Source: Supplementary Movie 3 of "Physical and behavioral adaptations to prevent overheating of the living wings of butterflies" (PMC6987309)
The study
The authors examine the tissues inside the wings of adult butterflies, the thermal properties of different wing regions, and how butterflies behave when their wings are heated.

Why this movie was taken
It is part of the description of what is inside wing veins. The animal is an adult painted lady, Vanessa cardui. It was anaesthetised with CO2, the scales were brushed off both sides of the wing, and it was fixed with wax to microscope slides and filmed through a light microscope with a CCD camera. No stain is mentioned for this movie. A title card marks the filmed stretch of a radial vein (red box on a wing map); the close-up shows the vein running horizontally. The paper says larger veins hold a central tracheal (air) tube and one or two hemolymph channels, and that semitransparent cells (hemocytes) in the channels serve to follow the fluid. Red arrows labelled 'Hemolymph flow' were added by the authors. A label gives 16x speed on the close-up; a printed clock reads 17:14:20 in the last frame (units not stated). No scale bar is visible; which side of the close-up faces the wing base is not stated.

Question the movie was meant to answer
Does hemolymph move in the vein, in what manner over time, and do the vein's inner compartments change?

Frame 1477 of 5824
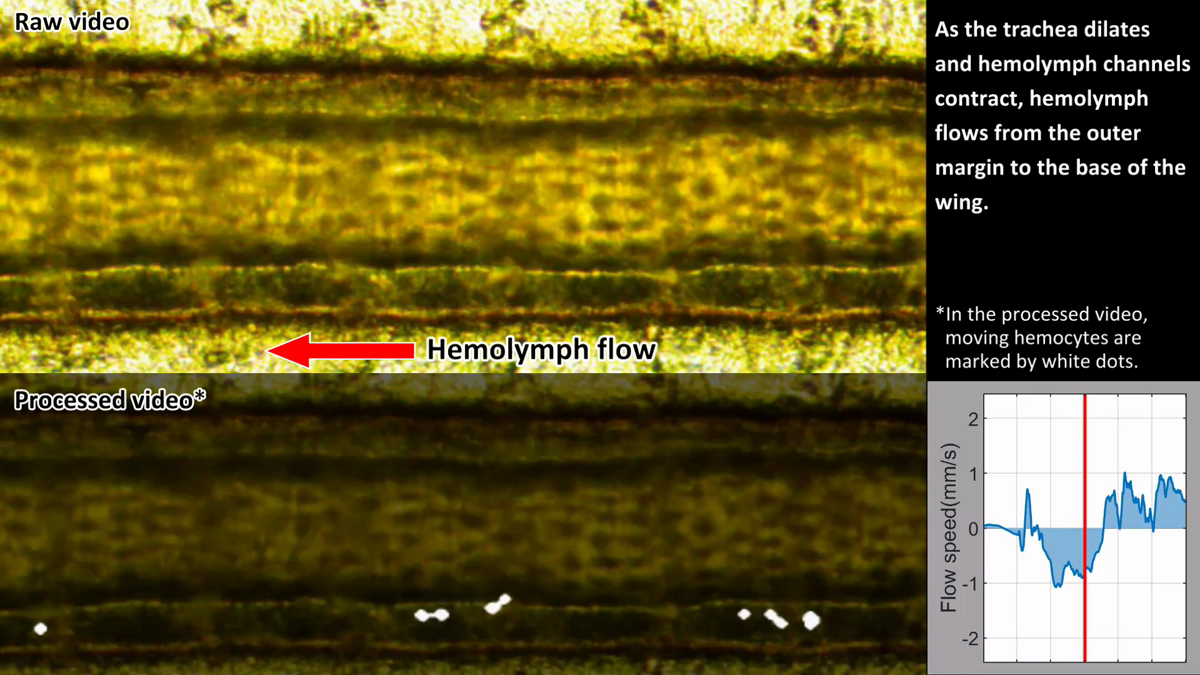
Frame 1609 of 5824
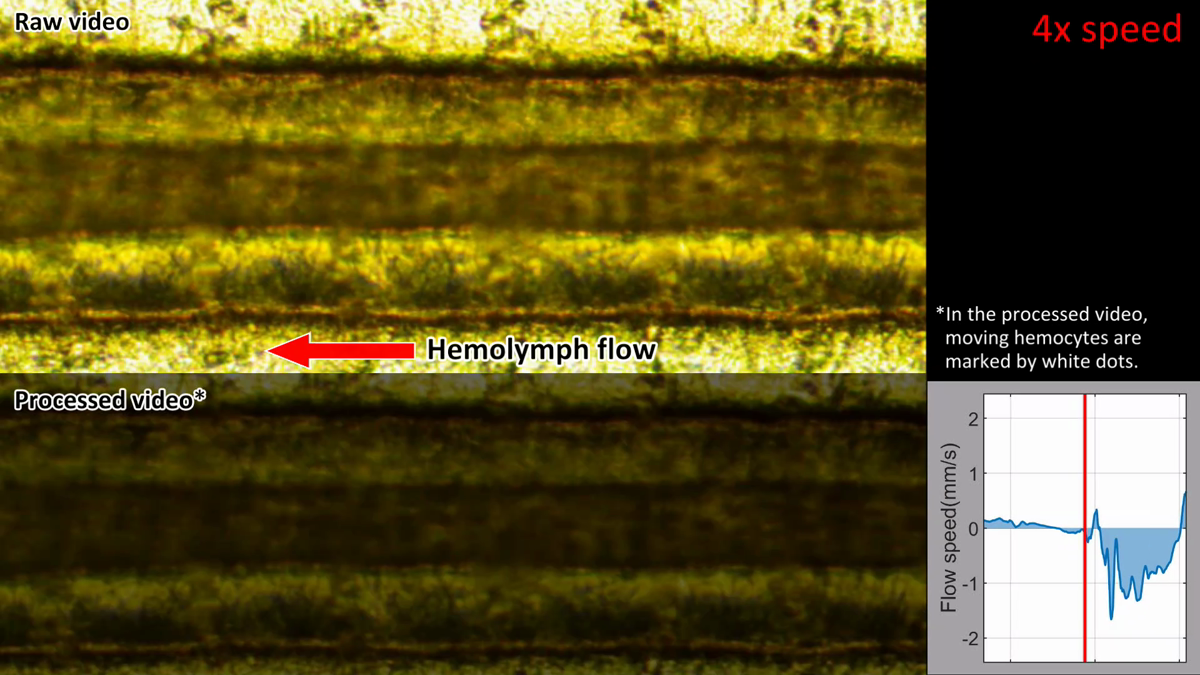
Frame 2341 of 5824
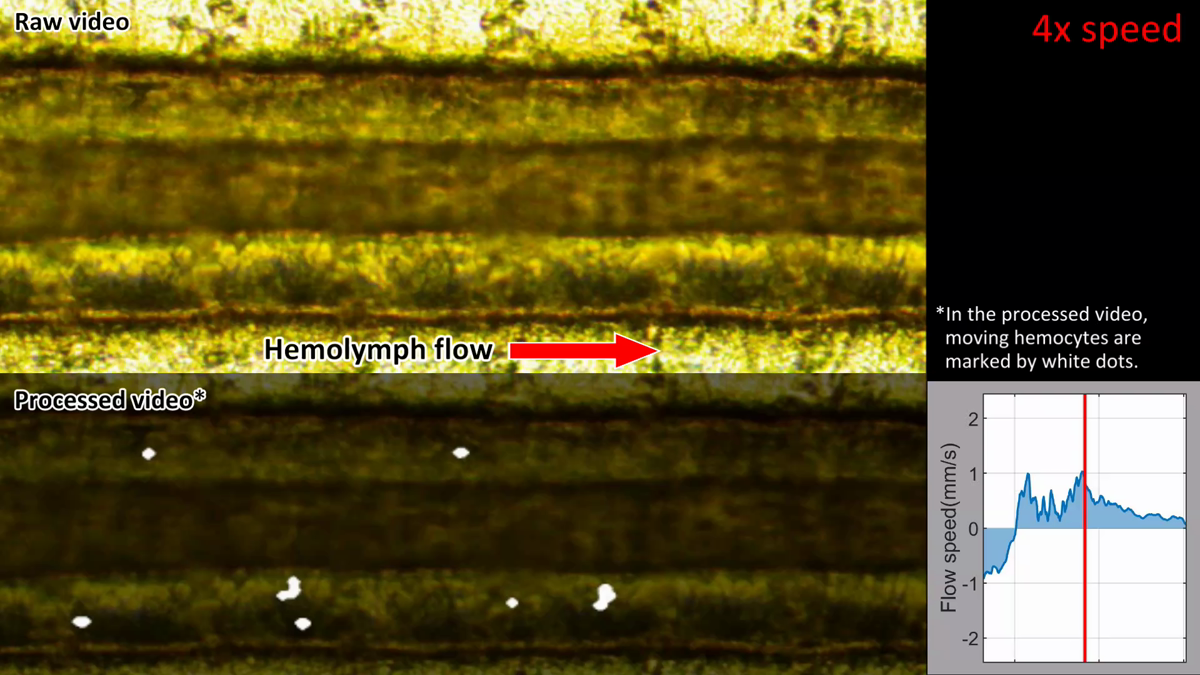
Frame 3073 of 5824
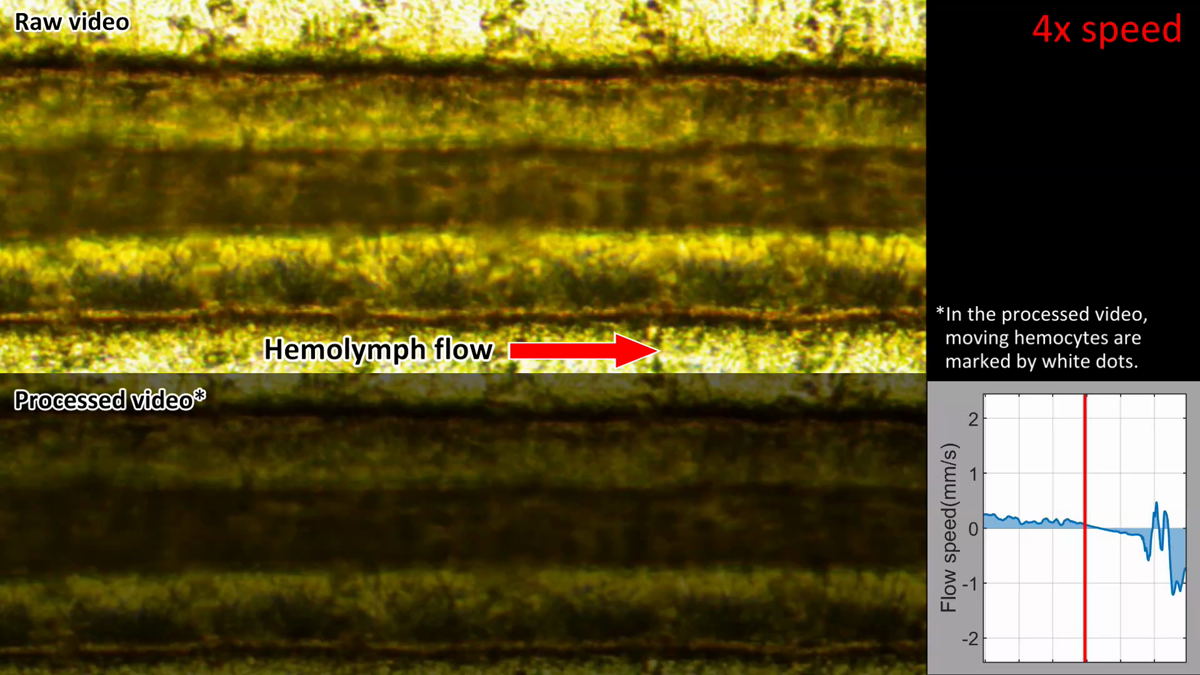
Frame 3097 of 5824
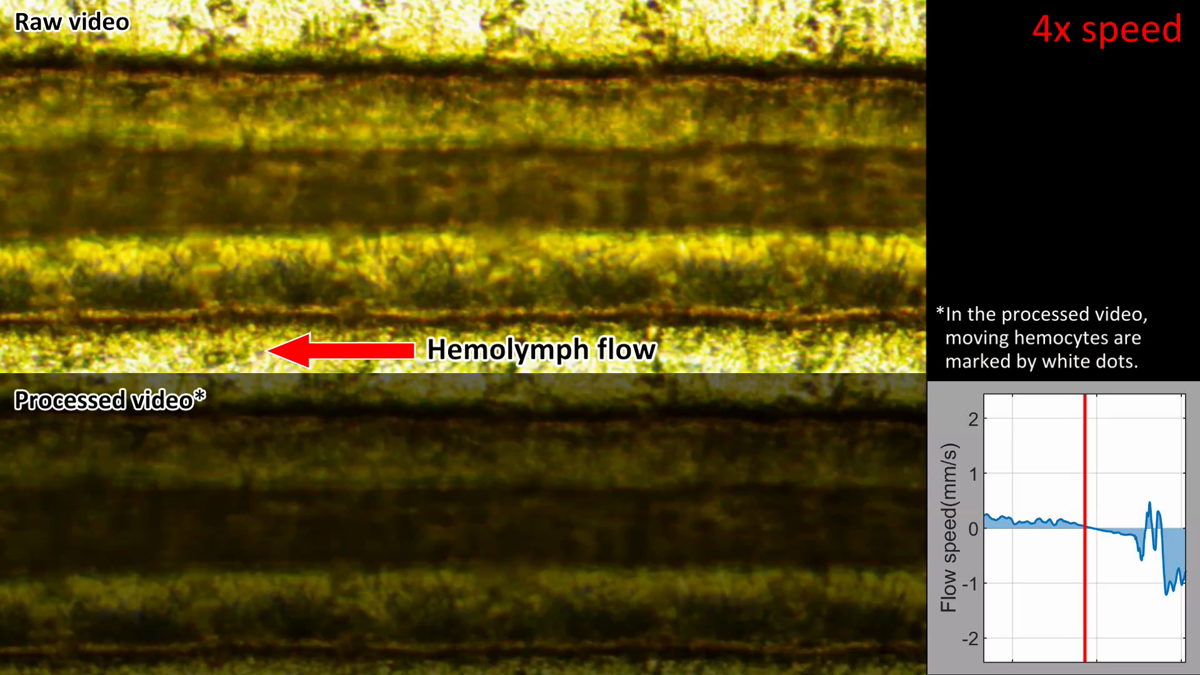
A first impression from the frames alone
Each tide may move more hemolymph than local air-fluid exchange explains, with more going out to the wing than coming back. Seen: strong basal flow of roughly 0.8-1.6 mm/s is short and runs through squeezed channels. Outward flow is slower but much longer and runs mostly through wide channels. Rough hand integration, scaled to the roughly 3 min 50 s cycle, gives several centimetres of travel each way, with the outward area perhaps a fifth larger in the cycle from frame 1609 to 3160. Inference: wider channels during filling should make the volume difference larger still. That would mean a net one-way component on top of the tide, with return through other veins. The travel is also comparable to or longer than the wing, so distal branches must take up fluid or pass it on; a dead-end tube of this calibre exchanging about a quarter of its width would struggle to do so. This is uncertain: two-dimensional widths are not areas, and the trace may favour fast hemocytes.

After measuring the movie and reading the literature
More blood seems to enter wing than returns
In one vein of one painted lady butterfly, the plotted blood speed adds up to more travel outward than back in all 3 tides seen, but cells were hardly tracked during the rapid squeeze, so a true one-way circulation is possible and not shown.

What could not be tested comes first: channel area, a return vein, and cell speed in the rapid squeeze. Without these the proposed one-way circulation cannot be settled.

A wing vein holds an air tube between blood channels. When the air tube swells, blood leaves for the body; when it narrows, blood runs outward. The first reader saw that outward travel seemed larger than return.

The sum is right. In the speed plot rebuilt from the scrolling graph, outward travel exceeds return in 3 of 3 cycles of one vein in one animal: net 6 and 12 mm on strokes of 30-44 mm, and a third cycle with unmatched ends of 46 out and 27 back. Marked cells move at the plotted speed for a vein about 210 um wide. Width falls by 41%, and weighting by width raises the ratio to 1.6-1.75, by width squared to 2.3.

The meaning is open. In both squeezes with measured widths, two thirds of the narrowing happens in 14-18 s while the trace is near zero and few cells are marked. Return flow of 0.64-0.77 mm/s there would cancel the plain sum. The width-weighted sum would need 1.2-1.45 mm/s, and the width-squared sum 1.7-2.2 mm/s, faster than anything plotted. So missed cells could explain the reader's excess, but not every version of it; cells outrunning fluid in wide channels could add more (not measured).

The flow may also really be low then. It follows local width change by 17-21 s in both cycles, although the paper states zero lag in nine animals. Cell displacements put the graph in step with the video in two of four steady segments and leave two undecided. Filling that spreads along the wing would give such a lag; untested.

The reader's second argument fails as stated. About 97 mm of branching veins lie beyond the box on the paper's map, for an assumed 30 mm wing. They roughly hold the return stroke by width squared; the outward stroke looks too large.

The paper plots speed and width (Fig. 1g) and prints that channels contract faster than they dilate in 21 animals (Supplementary Fig. 6a), without integrating flow. It draws a radius-to-cubitus loop in a lycaenid. Grasshopper wings show net drift on a pulse (PMC10036482). A net current here is plausible, about one in five, of a known kind, and unproven.

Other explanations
1. True net outward drift in the radius with return elsewhere (about 25%). For: 3 of 3 cycles; width weighting enlarges it; about 275 cells out against 154-171 in per cycle over two overlapping windows, uncorrected for detection; a lycaenid forewing in the same paper is drawn with flow out by the radius and back by the cubitus; the map draws an open discal cross-vein. Against: no return limb filmed, areas unknown, squeeze badly sampled.

2. Unequal sharing between the vein's two channels or with neighbours, without wing-level circulation (about 15%). For: in the lycaenid hindwing the two channels can run opposite ways. Neither shown nor excluded here; the upper channel has too few cells.

3. Reader's argument that the travel is too long for a dead-end wing: rejected as stated. The title map gives about 97 mm of vein beyond the box if the wing is 30 mm (assumed), equal to 34-49 mm of this vein by width or 14-29 mm by width squared. Return flow needs about 58 or 23 mm in the reader's window, outward flow about 93 or 52 mm. So the return fits by width squared and is somewhat over by width; the outward stroke exceeds both. Schematic widths make this rough.

4. Plot zero error: unlikely. 0.01 mm/s offset gives 2.4 mm per 240 s.

5. Graph out of step with the video: argued against by zero shift being best in 2 of 4 outflow or inflow segments, unresolved in the other 2. A shift would not change the unweighted integral.

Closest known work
Nearest: PMC6987309 (opened), same movie. It has the reversing flow, the unequal contraction and dilation rates, and a radius-to-cubitus loop in lycaenids. Left as new: the integrated outward excess in one V. cardui vein, and the lag in this movie.

PMC10036482 (opened at keyword passages): grasshopper wings pulse back and forth at about 0.56 Hz with net movement to the tip and down cross-veins. Same idea, different insect, pump and time scale. It classes V. cardui as tidal.

PMC8444497 (opened at keyword passages): Lepidoptera vein branching with tidal flow; no net flux in those passages.

Wasserthal's Attacus and pierid papers are cited there as primary sources and were not opened, so an earlier report of net drift cannot be excluded.

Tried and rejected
- Cell tracking through the 4x squeeze: kept frames 1.3 s apart, too coarse.
- Slow basal lead-in before squeeze 2: 7 cell pairs, 0 fit the plotted direction and 2 the reverse; against the trace, too few to weigh.
- Reversal timing by cells: no clear best shift.
- First cell counts included label text; corrected in a check.
- Clock as time base: disagrees with plot ticks twofold.
- Dead-end length argument.
- Line-centroid reading flattens the sharpest peak (-1.46 against about -1.65), estimated under 0.5 mm.
- Lag for single squeezes is unstable (17 s, and 28 s at the search limit); the two fills give 17 and 15 s.
- Seven searches gave no report of net flow in a tidal butterfly vein.

